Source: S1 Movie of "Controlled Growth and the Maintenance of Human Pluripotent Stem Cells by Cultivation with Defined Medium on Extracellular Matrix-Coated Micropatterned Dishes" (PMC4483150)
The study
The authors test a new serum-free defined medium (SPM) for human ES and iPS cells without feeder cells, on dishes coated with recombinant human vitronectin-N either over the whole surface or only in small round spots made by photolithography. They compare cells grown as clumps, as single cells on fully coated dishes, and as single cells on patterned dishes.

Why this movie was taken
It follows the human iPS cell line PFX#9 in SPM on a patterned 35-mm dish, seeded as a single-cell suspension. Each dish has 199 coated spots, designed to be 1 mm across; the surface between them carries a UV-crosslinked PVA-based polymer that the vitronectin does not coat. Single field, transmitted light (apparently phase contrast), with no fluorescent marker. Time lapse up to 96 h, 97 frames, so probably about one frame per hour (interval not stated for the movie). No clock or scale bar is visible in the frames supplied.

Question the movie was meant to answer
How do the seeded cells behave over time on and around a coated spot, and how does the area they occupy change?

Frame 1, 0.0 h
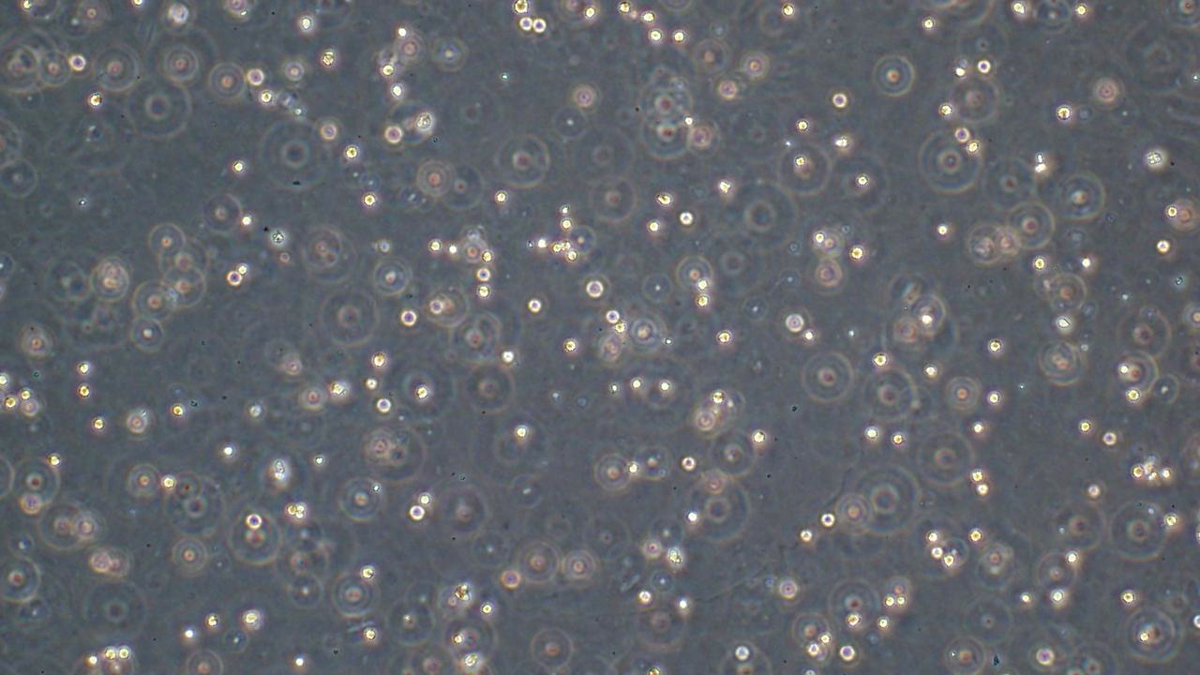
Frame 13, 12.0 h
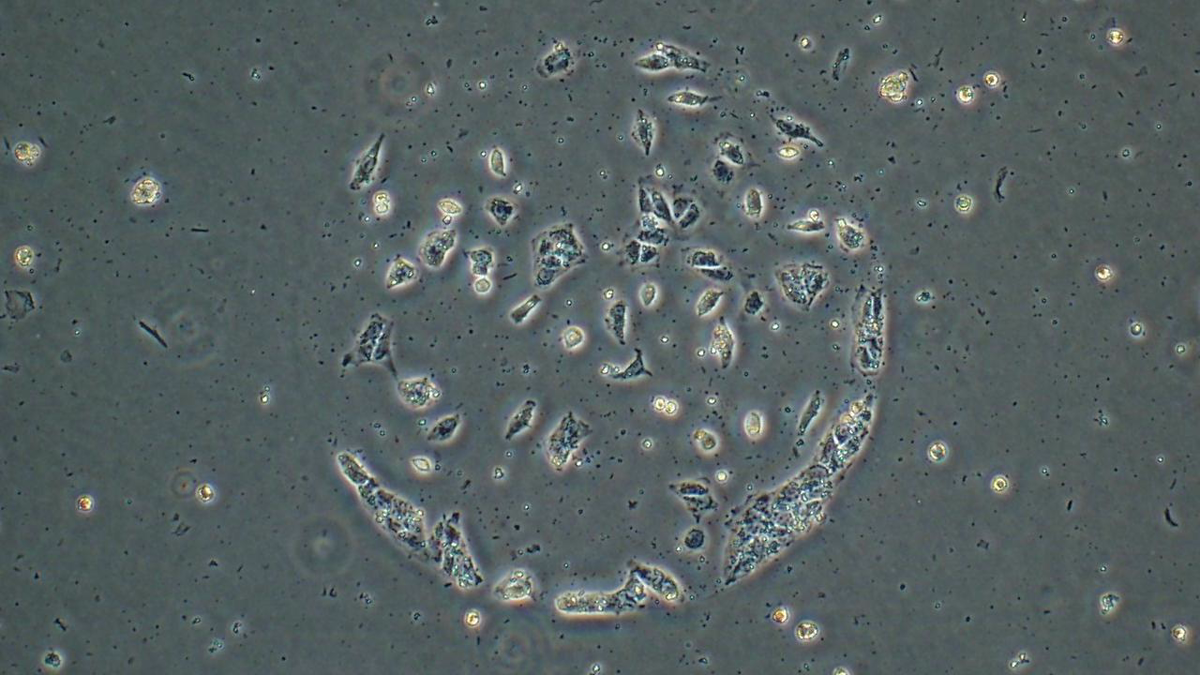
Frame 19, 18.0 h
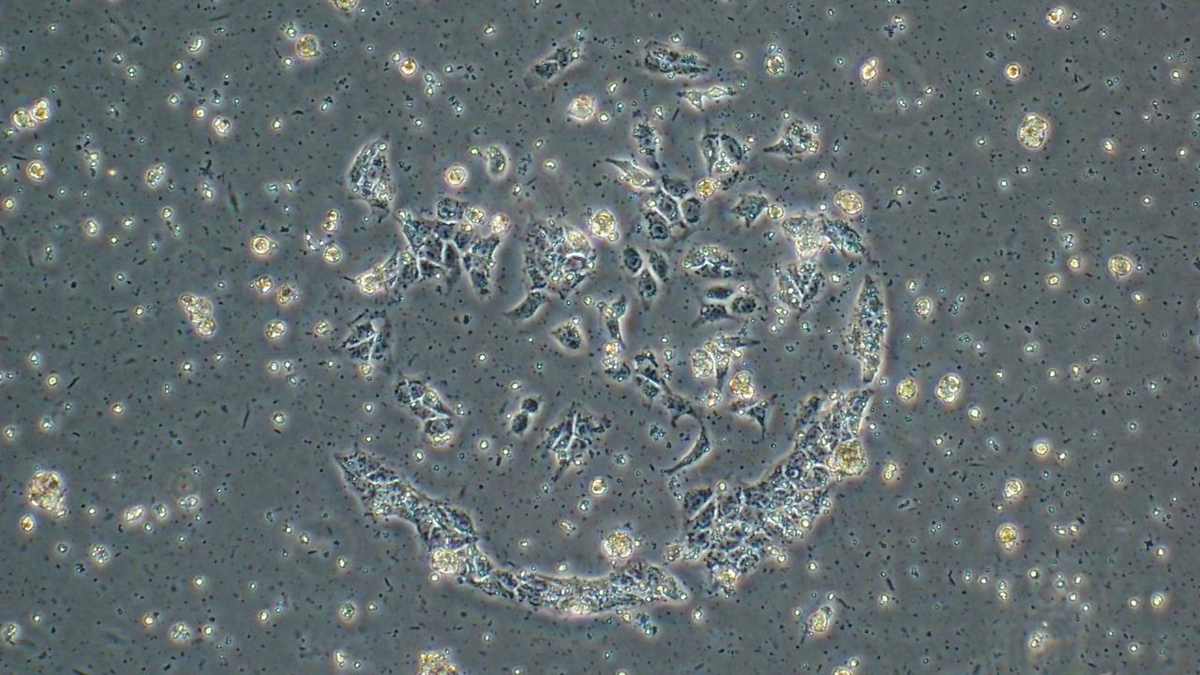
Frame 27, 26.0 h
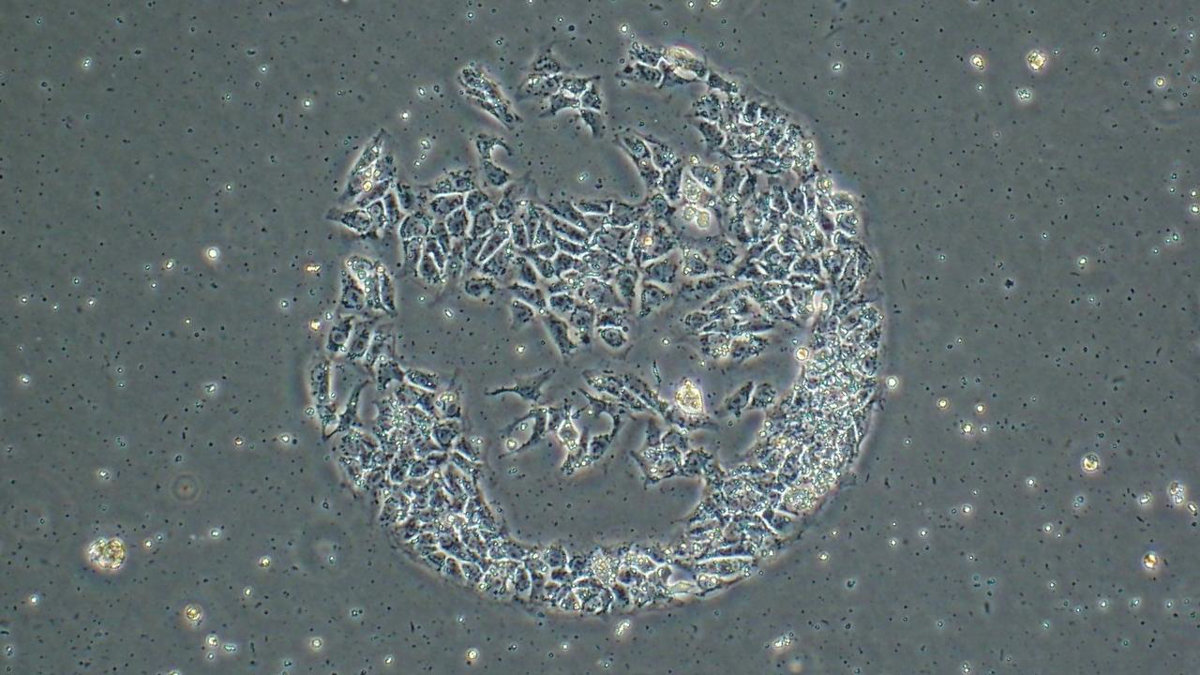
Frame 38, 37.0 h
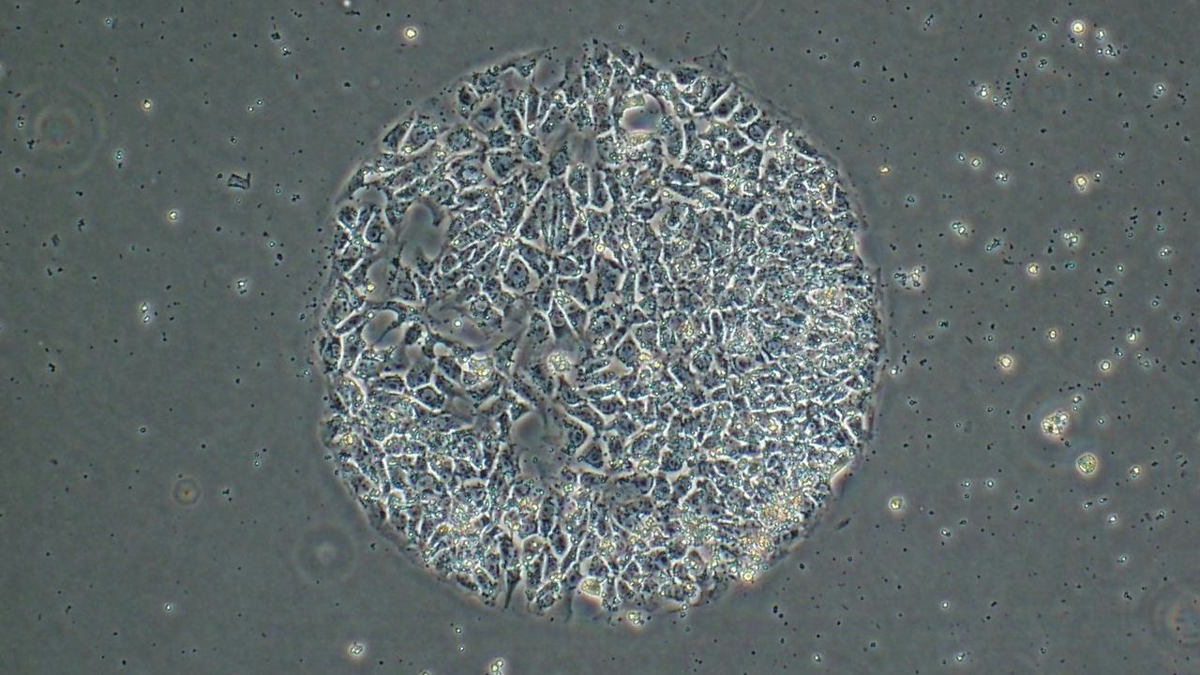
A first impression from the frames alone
Non-adherent cells remain able to join after about 17 h, and a disturbance delivers them. Seen: rounded cells and clumps rest on polymer for hours, flood the field at 17-18 h, and several land on attached patches and flatten into them by 19-21 h, when filling accelerates. Inference: some cells survive roughly 17 h without matrix, perhaps because clumping preserves cadherin contacts. In other work, dissociated human pluripotent cells often die quickly. The area curve is then partly a record of when the dish was moved, and each spot may draw founders twice. Arrivals could instead be recently detached from other spots.

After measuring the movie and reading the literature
Loose stem-cell clumps still join spot at 17 h
Loose human iPS cells and clumps were stirred up across a patterned dish about 17 hours after seeding, and 8 of 16 arrivals followed by eye on one sticky spot flattened and stayed, though most of the later filling happened away from them and where the arrivals came from was not seen.

What cannot be settled comes first. The question needs labelled cells, a viability dye, or a dish washed before 16 h. None exists, there is no second movie, and hourly frames lose every clump between polymer and spot. Late joining can be seen; where the cells had been cannot.

From 3 to 16 h the loose human iPS cells and clumps on the polymer become steadily stiller: the share in place an hour later rises from 0.12 to 0.79, and some keep their place for about 10 h. At 17 h this ends within one frame. Persistence falls towards chance, loose objects rise fourfold, the background brightens, and the field shifts by less than half a pixel.

I followed 16 arrivals frame by frame. Eight flattened and stayed, six clumps and two single cells. One partly spread, two stayed rounded, two were unclear and three had gone an hour later. My first draft counted too many. The eight were plainly alive and adhesive at landing.

Stirring starts again near 41, 65 and 89 h, with quiet stretches between, and the rhythm peaks at 24 h. Handling or flow in the dish is the likely cause, but this is inference. The later episodes cannot test landing because the spot is nearly full.

Landings account for part of the growth only. Taking all 16 sites whatever their fate, cover gained exceeds matched controls at 20 h (p 0.044) and 22 h (p 0.009) but not at 24 h (p 0.12). The sites, 21% of the area, hold 44% of the gain at 16-20 h, 32% at 16-24 h and 17% at 24-29 h, when filling is fastest. An automatic tile test found no effect. Growth and spreading, perhaps helped by new medium, do most of the filling. Recent detachment from other spots remains a live rival: no resident patch here was seen to leave, yet other spots are out of view.

The source paper says some cells from uncoated areas could reach the spots while others died, and its Fig 2F shows a break near 17 h without comment in the text read. Suspended iPS aggregates are known to survive with ROCK inhibitor, and attached cells are known to join colonies. What is left is the lateness, the arrival from suspension, and the daily stirring, on one spot. It is a caution for reading area curves or clonality from patterned dishes rather than a new mechanism.

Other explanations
1. Arrivals recently detached from other spots. For: no arrival was traced, other spots are out of view. Against: multicellular clumps already rested on polymer before 17 h; on this spot the mask loss from 16 to 18 h (7%) is no larger than between earlier frames (10-13%), and no resident patch was seen to detach. The loss test is weak because debris can mask a loss. As the main source 0.35; a mixture is likely enough.
2. Ordinary growth and spreading, with or without fresh medium, gives most of the 16-29 h rise. For: 68% of the 16-24 h gain and 83% of the 24-29 h gain lie outside the 16 discs; slope outside rises; excess at sites is not significant by 24 h. Against as the whole answer: 44% of the 16-20 h gain lies in 21% of the area. Unscored arrivals outside the discs would weaken this. 0.75.
3. Clumps only rest on top and are later lost. True of 3 of 16, possibly up to 5; not of the 8 that flattened. As the main account 0.05.
4. Imaging artefact. Against: shift 0.4 px or less and residents recognisable in the strips. It does inflate area at 17-18 h. 0.02.
5. Cadherin contact in clumps preserves survival. Not tested; 2 of the 8 that flattened were single cells, so clumping is not strictly needed at landing.

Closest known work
Nearest: PMC4483150 (source, opened). Same: cells from uncoated polymer can reach coated spots; Fig 2F has the break. Left as new: arrival as late as 17-21 h, from suspension and mostly as clumps, after a recurring disturbance, with 8 of 16 followed to flattening.
PMC4585647 (opened, passages): dissociated human pluripotent cells join colonies, but as attached, crawling cells.
PMC4110749 (opened, passages): heavy loss of hESCs in the first 12 h after plating; ROCK inhibition lets cells reattach. No late wave of unattached clumps in the passages read.
PMC9687832 (opened, passages): dissociated human iPS cells form growing aggregates in suspension within 24 h with ROCK inhibitor, so survival without matrix is ordinary under that condition.
PMC2215775 (opened, passages): in their conditions no hESC aggregates formed without predifferentiation or ROCK inhibitor; this case depends on an unstated condition.
PMC2500174 (opened, passages): Rock-myosin and cell contact, background.
PMC7983807 (search opening only): dish motion redistributes cells at seeding.

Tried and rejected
My first-draft count of 13 landed sites: strips show 8 clear, 1 partial, 2 rounded, 2 unclear; the 3 lost were already listed. The first local test used only sites where arrivals had seemed to stick (p 0.017 at 20 h, 0.003 at 22 h, 0.008 at 24 h); with all 16 sites the 24 h difference is lost (p 0.12). Sites remain hand-picked.
Automatic arrival detection with a tile test found no significant difference in any setting (p 0.10-0.86; at 20-24 h one setting ran the other way). It marked attached bright cells and left few arrival-free tiles, so it is weak, but it does not support the claim.
First texture mask counted loose debris and was replaced; first spot fit was too large (630 px) and 586 px was used later.
Disturbances at 41, 65 and 89 h could not serve as repeats of landing. Literature searches found no direct match; a limited search.

